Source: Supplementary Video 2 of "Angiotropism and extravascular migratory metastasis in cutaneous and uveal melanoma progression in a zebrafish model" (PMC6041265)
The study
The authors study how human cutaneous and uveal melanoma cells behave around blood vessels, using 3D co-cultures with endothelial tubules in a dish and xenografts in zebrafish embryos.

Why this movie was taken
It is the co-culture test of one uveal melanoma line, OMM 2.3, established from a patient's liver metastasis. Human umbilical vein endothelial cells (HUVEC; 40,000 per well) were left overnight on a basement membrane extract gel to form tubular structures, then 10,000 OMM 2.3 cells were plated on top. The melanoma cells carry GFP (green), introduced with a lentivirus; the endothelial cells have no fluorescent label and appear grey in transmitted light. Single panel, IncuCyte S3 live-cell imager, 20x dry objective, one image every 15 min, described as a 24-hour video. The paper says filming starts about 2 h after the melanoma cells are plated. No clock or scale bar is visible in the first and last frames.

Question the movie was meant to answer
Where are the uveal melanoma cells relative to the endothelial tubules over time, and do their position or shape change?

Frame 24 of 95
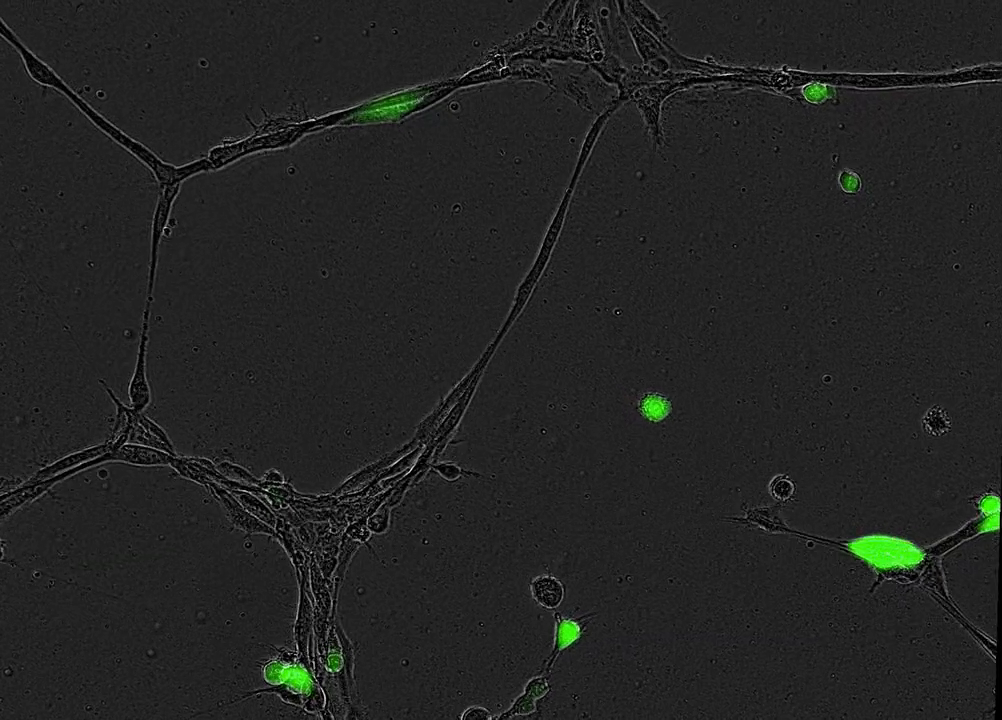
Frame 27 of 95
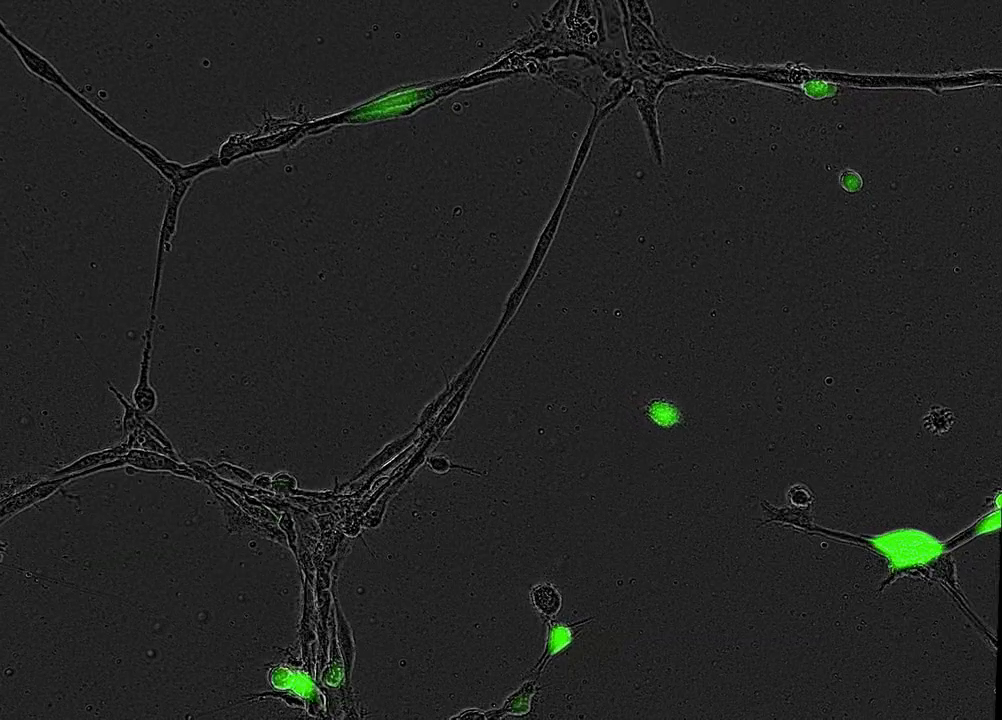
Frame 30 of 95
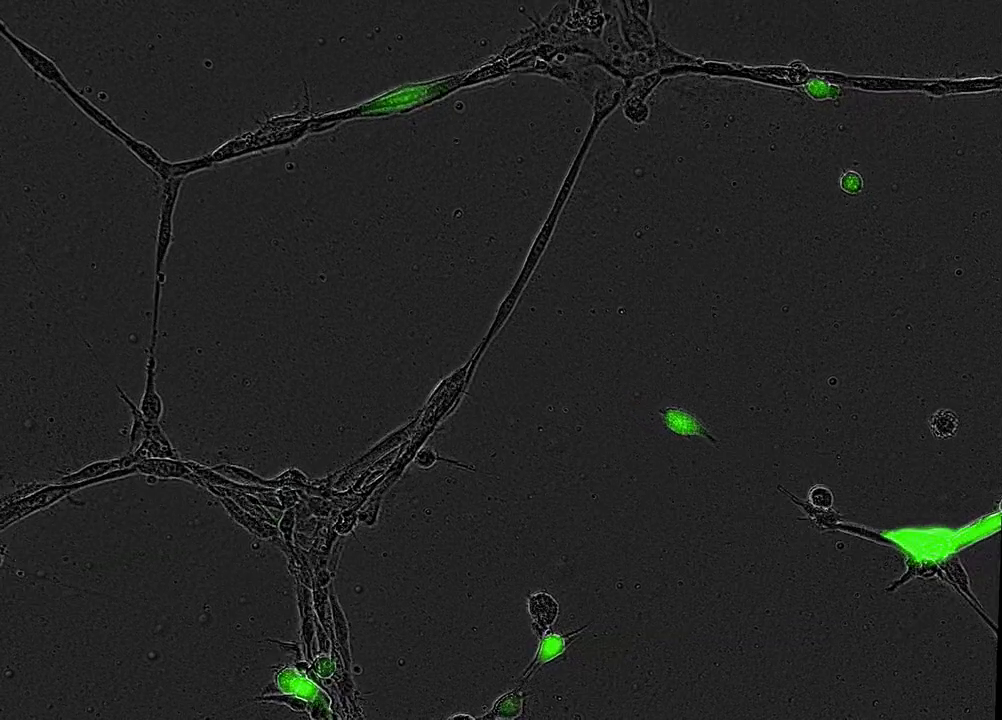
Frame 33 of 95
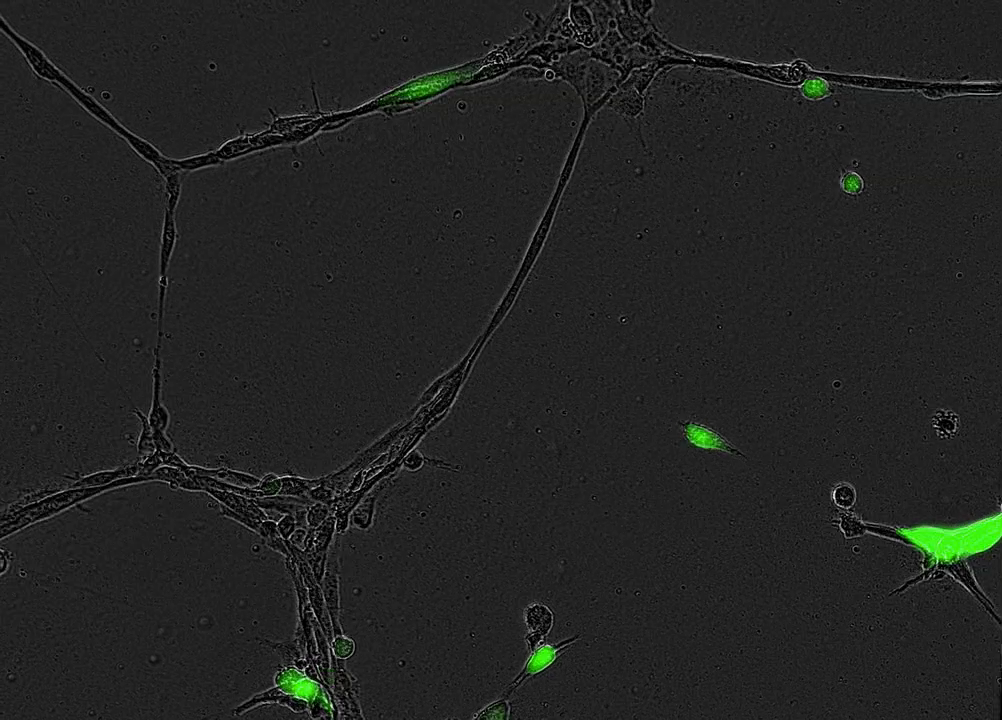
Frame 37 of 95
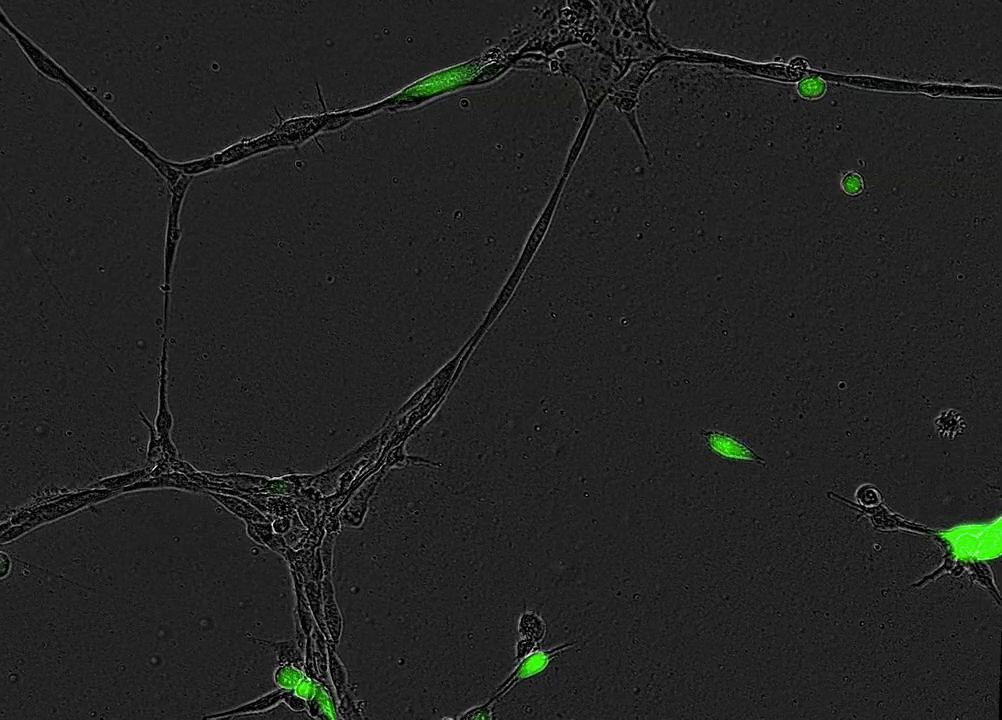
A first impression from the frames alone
A dormant round melanoma cell polarises while the severed endothelial cord is recoiling, and crawls roughly parallel to the cord's axis. Seen: the cell stays round and nearly still for about 6 h, becomes slightly oval by frame 27, has a process pointing at the cord by frame 30, then crawls as a spindle. In the same interval the HUVEC tip retracts and nearby gel particles shift the same way. The path is roughly parallel to the old line of the cord. A round melanoma cell farther off stays put. Inference: the trigger may be the dynamic pull on the gel (moving strain or newly aligned matrix) rather than a steady soluble attractant, because the HUVECs were present from the start. Onset during a mechanical event is what would be new here. It is one cell, and chance timing or late adhesion are live alternatives.

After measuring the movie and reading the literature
Melanoma cell polarises hours after gel stretching begins
One round melanoma cell on open gel stretched out and crawled toward a shrinking cord of blood-vessel cells, along the line in which the gel was being pulled, but the pulling had started hours earlier and another cell in the same movie did not follow it, so pulling is not shown to be the cause.

The stretch of the gel does not explain when this cell moved, and the direction match fails in the next cell tested. The gel around the focal OMM 2.3 cell was already extending at 3.5-4.1% per hour from frame 5 to 25. The cell polarised at frames 27-28, and the rate did not rise then. Of two polarising off-cord melanoma cells in this movie, one took the axis of prior gel extension (27 against 25 degrees) and one did not (52 degrees apart), though the second sits in a chain of cells.

The behaviour itself is real. The cell is round until frame 24, reaches an aspect ratio of 1.3 at frame 27 and exceeds 2 from frame 31. It sends a process toward the endothelial side from frame 28. After gel motion is removed it speeds up from about 1 to 7.4 px per frame, then slows below 2. It crawls; it is not dragged. The gel does deform: an imposed stretch is recovered as expected, and extension falls below 1% per hour late in the movie.

The recoil began early: the endothelial cord was nearly parted at frame 1 and its last thread gone by frames 5-9. A free round melanoma cell in the same field lived on gel extending 2-4% per hour and stayed round (1 of 1). Four other melanoma cells spread between frames 3 and 33, so late spreading is a plain account of the timing.

For a role in direction there is one cell. Its axis is closer to the extension axis than to the bearing of the nearest endothelial process (42-57 degrees, hand-read), and its fastest crawl coincides with the highest extension rate. Yet the extension axis then turns to 8-10 degrees while the cell stays at 24-26, and the path also points at where the endothelial tip later stops. A thin line on the path is seen only from frame 40 and may be left by the cell.

In the two other co-cultures no clean matching event was found. Across nine tracked onsets four axes lie within 15 degrees and five at 50 degrees or more, and most of these cells are doublets, merged or barely oval.

The source paper shows migration toward tubules with elongation, without gel mechanics. Breast cancer cells tracking toward HUVEC networks and macrophages moving toward a pulling source are published. What remains new is a gel-extension record around one cell; cause is untested. The deciding experiment is pulling the gel without HUVECs and timing many melanoma cells.

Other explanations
1. Gel strain as direction cue or delayed trigger (about 15%). For: focal axis match; peak speed at peak extension; precedent in macrophages (PMC6478854). Against: extension did not rise at onset (4.1 then 2.9 %/h); 4.5-5 h lag; up2 strained and round; 'low' off by 52 deg; the axis turns to 8-10 deg while the cell stays at 24-26. The strain axis leans toward the contracting cord, so it is not independent of position.
2. Soluble attraction (part of the best explanation, untested). For: the cell closes on endothelium. Against: its first process is not aimed at the nearest HUVEC process; HUVECs were present from the start.
3. Matrix strand or touch (about 10%). For: line on the path from f40, HUVEC process facing the cell at f29-31, published filopodial tracking (PMC8331046). Against: no line above noise in f10-26; it may be left by the process retracted at f39-40.
4. Passive drag or stabilisation artefact (under 3%). Against: 7.4 px/frame after gel motion is removed, with spindle and process.
5. The cell makes the strain itself (under 5% before f25). Against: strain present while round, also in the 60-150 px ring; gel ahead moves away from the cell.

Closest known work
PMC8331046 (opened, passages), nearest in behaviour: MDA-MB-231 cells move toward HUVEC networks in Matrigel with filopodia, 0.40 um/min; 68% within 65 um did so; chemotaxis or touch proposed. Differs: breast cells in 3D, no strain measurement in passages read.
PMC6478854 (opened, passages), nearest in mechanism: macrophages on collagen go to contracting myofibroblasts or a pulling microneedle; dynamic force needed, threshold about 0.8 um/min, switch within 5 min. Differs: cell type, fibrillar collagen, controlled force, fast response; gel motion here (a few px per hour) is far lower.
PMC10797481 (opened, passages): endothelial cells approach each other along force-aligned fibres, alignment 20-30 min before extension. Same class, one cell type.
PMC9424768 (opened, passages): smooth muscle cells on Matrigel plus collagen, traction-guided; cites substrate deformation directing keratinocytes (PMC6030620, not available).
PMC6834294 (abstract only): contractility remodels Matrigel into networks.
PMC6041265 (source, opened): migration toward tubules.
Left as new: a measured gel extension field around one melanoma cell before it polarised. No cause is added.

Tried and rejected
Axis test over all tracked cells: 9 onsets with a strain window; differences 1 (focal), 52 (low), 73, 50, 4, 63 (S3 a, b, d, pair), 58, 10, 14 (S1 midleft, up, b1) deg. 4 of 9 within 15 deg (1.5 expected by chance), 5 of 9 at 50 deg or more. Most are not usable: S3d is a doublet that then joins a cord and has one poor window; the S3 pair looks divided; S1up is two touching cells merged, the tracked one stays round; S1midleft and S1ctr are only slightly oval. S3a/b elongation (f41-46) may be doublets. Among cells with 2 %/h or more before onset, 1 of 3 matches (focal 1; low 52; S3 pair 63). My first draft used 'S1 up' and 'S1 ctr' as polarising single cells; withdrawn, and only the S1up neighbour is kept.
Integer texture tracking gave false near-zero gel motion. Chained small templates were noisy. Wrong start coordinates in a check and for S3 in a check, corrected. S3d f19-23 (-11.6%) is implausible and unused. 'up1' ends on a cord. Strand search before f27 found nothing above noise.

